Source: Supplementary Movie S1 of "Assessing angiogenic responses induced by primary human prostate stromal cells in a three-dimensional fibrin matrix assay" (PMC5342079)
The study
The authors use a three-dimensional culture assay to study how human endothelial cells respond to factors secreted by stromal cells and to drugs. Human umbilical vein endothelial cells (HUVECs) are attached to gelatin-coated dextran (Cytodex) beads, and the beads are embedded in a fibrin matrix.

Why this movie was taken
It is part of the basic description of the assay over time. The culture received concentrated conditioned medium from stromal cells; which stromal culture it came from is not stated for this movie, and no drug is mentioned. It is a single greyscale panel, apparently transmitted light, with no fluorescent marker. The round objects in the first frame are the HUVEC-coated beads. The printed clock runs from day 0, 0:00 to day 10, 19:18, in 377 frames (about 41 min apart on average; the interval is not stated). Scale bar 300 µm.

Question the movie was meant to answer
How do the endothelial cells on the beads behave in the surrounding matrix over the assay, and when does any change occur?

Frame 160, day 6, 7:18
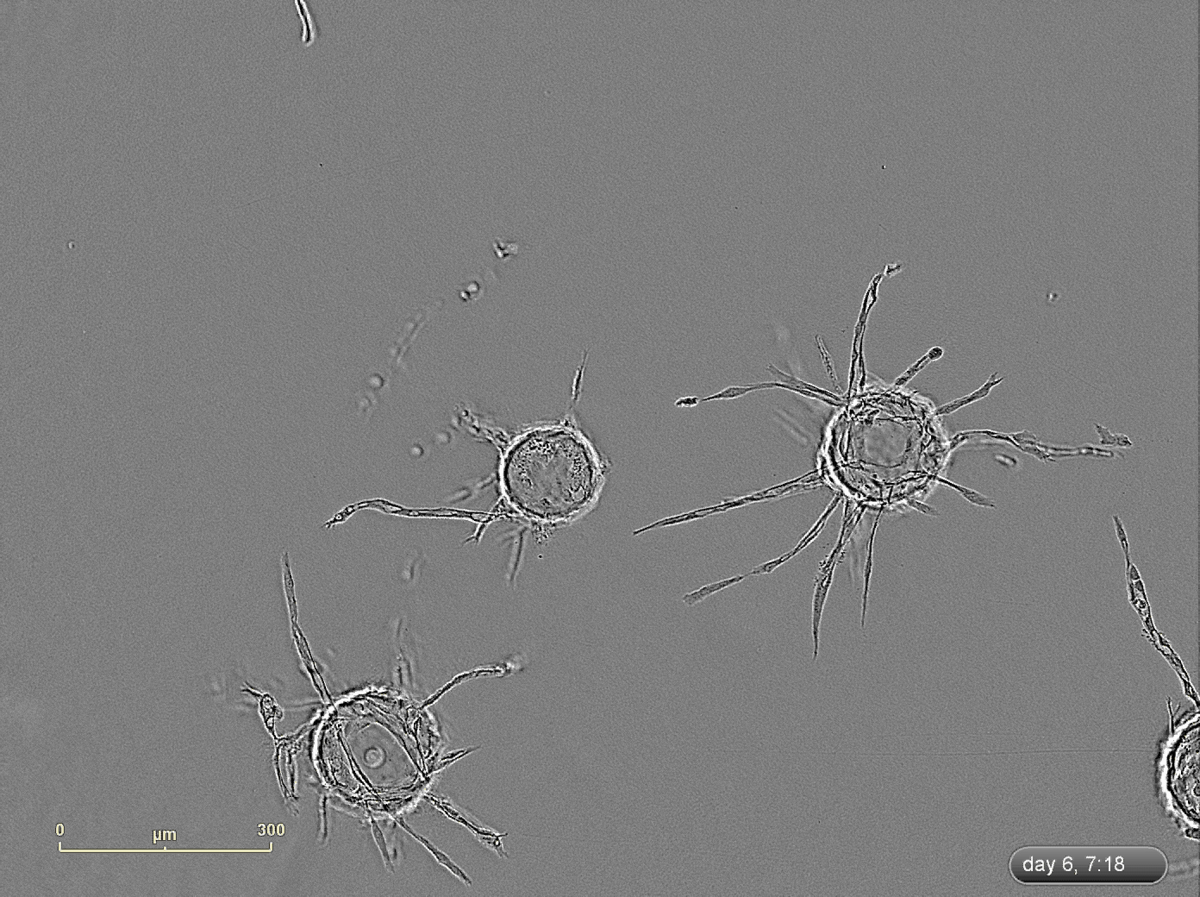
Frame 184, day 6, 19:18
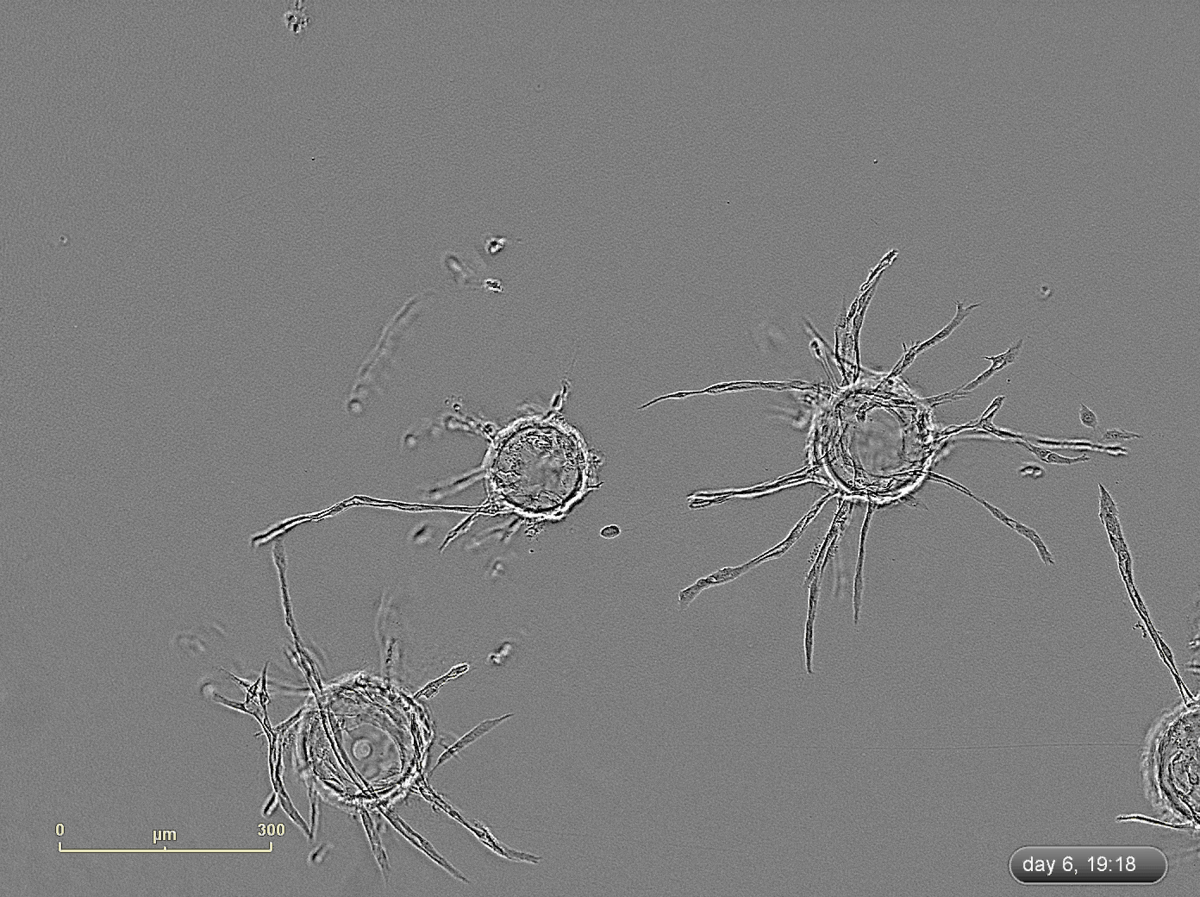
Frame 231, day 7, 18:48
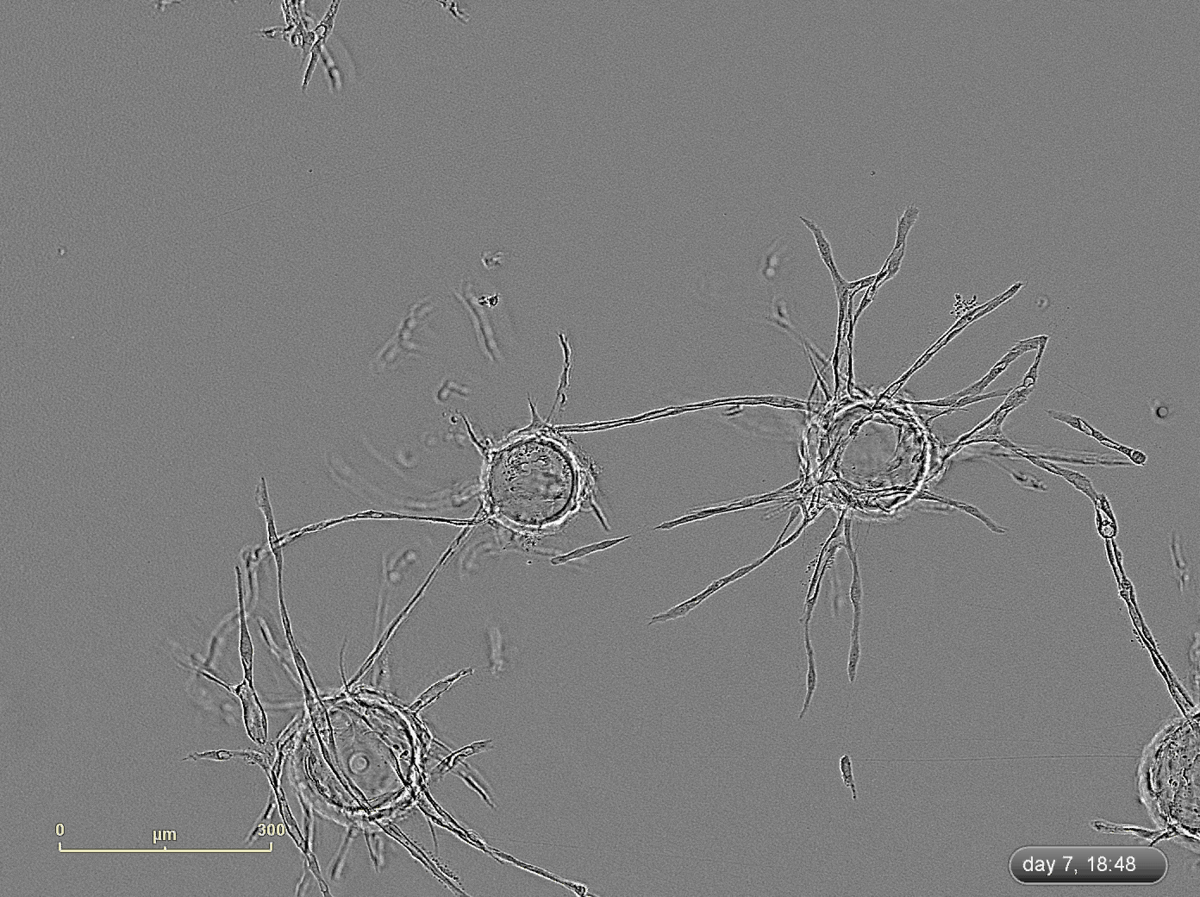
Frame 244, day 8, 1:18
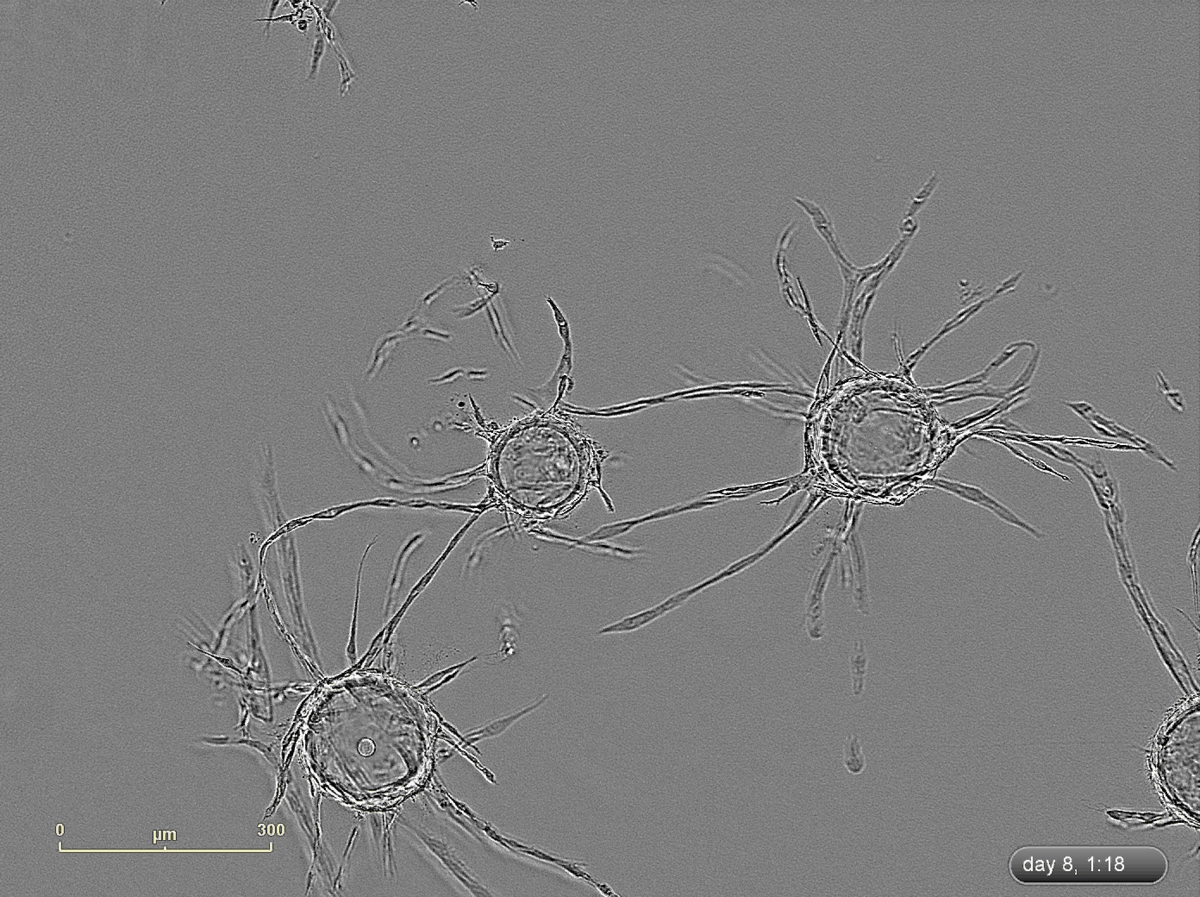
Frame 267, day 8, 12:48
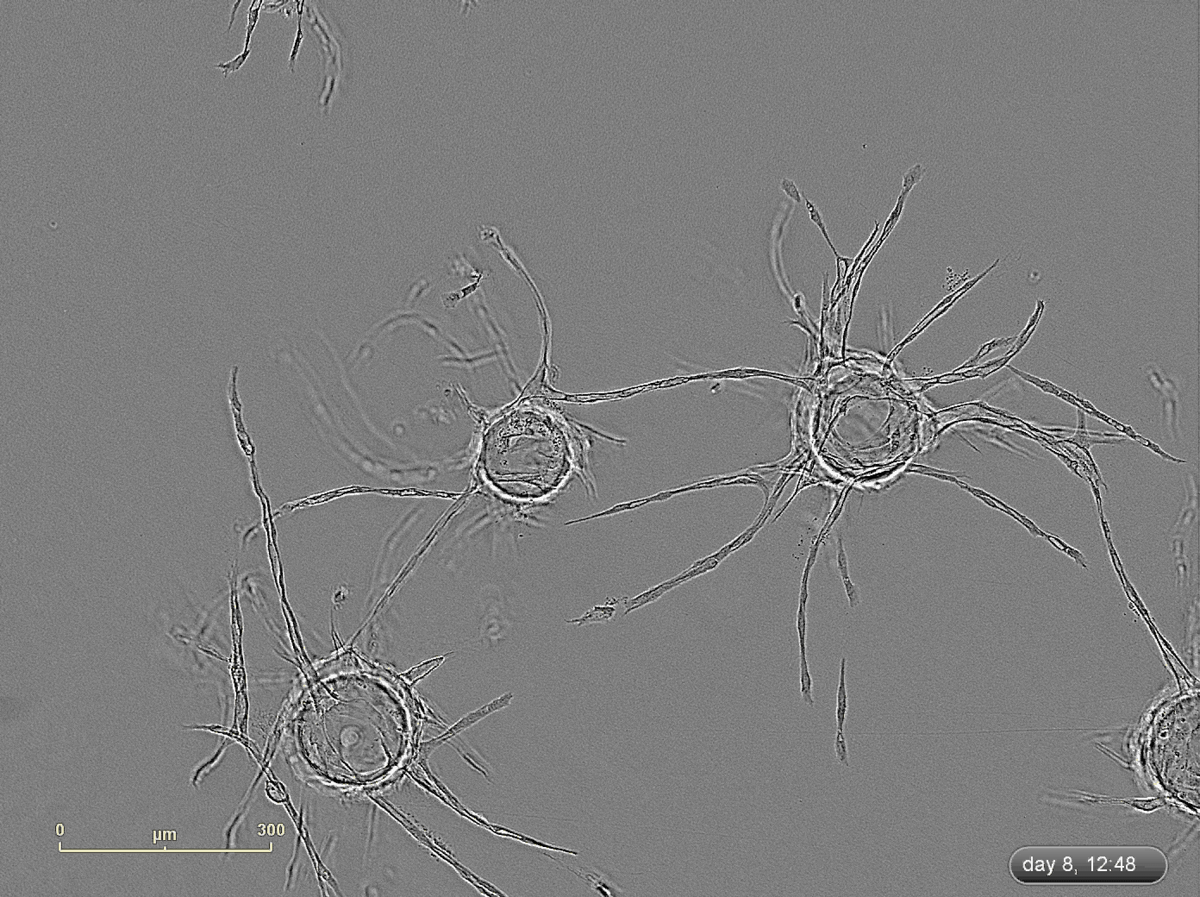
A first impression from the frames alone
A cell freed from one bead's sprout may end up inside a sprout of another bead. The notes record the partly visible bead's strand losing its leader on day 5. A free body ahead of that strand in frame 140, granular at first, is a clear spindle beside the upper right bead's right-hand sprouts by frame 151. A spindle stays in about that place through frames 161-258 and lengthens. By about frames 279-290 it runs into the upper right bead's forked sprout, and by frame 301 it forms the outer part of the long arch. The notes report the separation and the later joining but not the whole route. If the identity holds, a detached leader survived about three days and was adopted by another parent 'vessel', giving a strand of mixed origin. The sightings are seen in the frames; identity between sampled frames and formation of a junction are inference.

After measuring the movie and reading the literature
Escaped vessel cell multiplies, then joins another sprout
In one tracked case, a cell that broke off the tip of one bead's vessel sprout lived free in the gel for about 3.3 days, grew into a many-celled cord, and then met end-on and stayed attached to a sprout from a different bead.

In this assay endothelial sprouts grow from beads into fibrin, and neighbouring sprouts are expected to meet and fuse. The finding asked whether a cell lost from one bead's sprout was later taken up by another's. In the single case tracked, it was. No junction, nuclear or bead-specific label exists, so fusion, division and clonal origin are inferred.

At day 5, 14:00 (frame 135) the tip cell of the partly visible bead's strand necks off, and an hour later it is free; the strand behind balls up, then regrows. The free cell covers about 900-1340 square micrometres and crawls toward the upper right bead. Between 158 and 165 it becomes two linked bodies. One end rounds at 185 and three bodies are present by 187-189; the other end rounds at 195, and a two-lobed ball shows at 252. These look like divisions, though the first had no clear round stage. By 216-228 the group is a cord with bright-cored stretches.

At 286-289, after about 79 hours free, its left tip meets the upper right bead's sprout end-on and forms a Y. A focus jump at 280-281 blurs cord and host together while the deep strand stays sharp, which argues against mere crossing. The same test at 186 was inconclusive: the numbers for the chain and deep strand ran the wrong way in hand-placed boxes, though by eye the chain is blurred. At 301 the host's old outer branch breaks off, leaving the newcomer as the outer arch to the end, about 44 hours after joining.

A blurred piece of the deep strand comes near at 154-158 but returns to its strand. Another crosses the cord at 194-205 and drifts away; a small contribution there cannot be excluded.

Of six detached bodies noticed nearby, four rejoined a sprout: this one, one within three hours (176-182), the branch shed at 301 that rejoined at 345-350, and one seen in sampled frames. Two were still free at the end. Only this one changed beads. The other movie file is a duplicate.

The source paper's Figure 2C shows this body at two times, unlabelled, beside the fusion it points out; the text read does not mention it. The nearest paper opened, PMC10849774, used single beads at daily intervals. Coalescence of isolated endothelial cells is known in cardiac lymphatics (PMC6881115, abstract only). This is a clear new case of a known kind, worth testing with two-colour beads.

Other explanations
1. The spindle came from an upper right bead sprout (about 0.03). A blurred piece of that bead's deep strand lies beside the cell at 154-158, but it rejoins its own strand at 158-160.
2. A deep-strand cell joined the cord at 194-205 (about 0.12 for at least one cell). A blurred piece crosses the right end, stays out of focus, and drifts off by 207-213. This would make the cord not purely of one origin.
3. The cord only crosses the fork (about 0.08). Against: shared defocus, end-on contact, Y shape, and the arch holding after the outer branch leaves. For: the depth resolution is unknown and the 186 test was inconclusive.
4. Dying debris (about 0.01). It was granular at 136-148 but then grew for days.
5. Drift or splice artefact (about 0.01). Jumps of up to about 24 px move the neighbours together.

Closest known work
Nearest opened: PMC10849774 (key-word passages), HUVEC bead sprouting in fibrin followed for 14 days. Same: assay type and long tracking. Differs: one bead per well and 24 h intervals, so transfer between beads could not occur or be followed; no detachment and rejoining in the passages returned.
PMC6045577 (opened by key words): disconnection in mouse cornea pruning, with the cells retracting to the mother vessel; not free growth and re-adoption.
PMC5342079 (source, opened in part): shows the free body in Fig. 2C without comment.
Nearest in kind but abstract only: PMC6881115, cardiac lymphatics partly formed by coalescence of isolated lymphatic cells. Also abstract only: PMC6594931, tip overtaking within sprouts; PMC3471071, stalk cells maintain the parental connection.
Left as new: one continuous record of a shed tip cell becoming a cord and joining another bead's sprout.

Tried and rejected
Tracking with filled masks failed from 153 on by merging with the deep strand and beads. A stricter version works to 182, with merges; cord length after that was not measured. The sharpness test at 186 came out opposite to expectation for two of three boxes and is treated as inconclusive. A lower right spindle that looks free at 145-155 may be tethered by a thin blurred thread and is not counted. The lower strand event (about 210-315) was seen only in sampled frames. The second movie file is a duplicate in the frames compared.

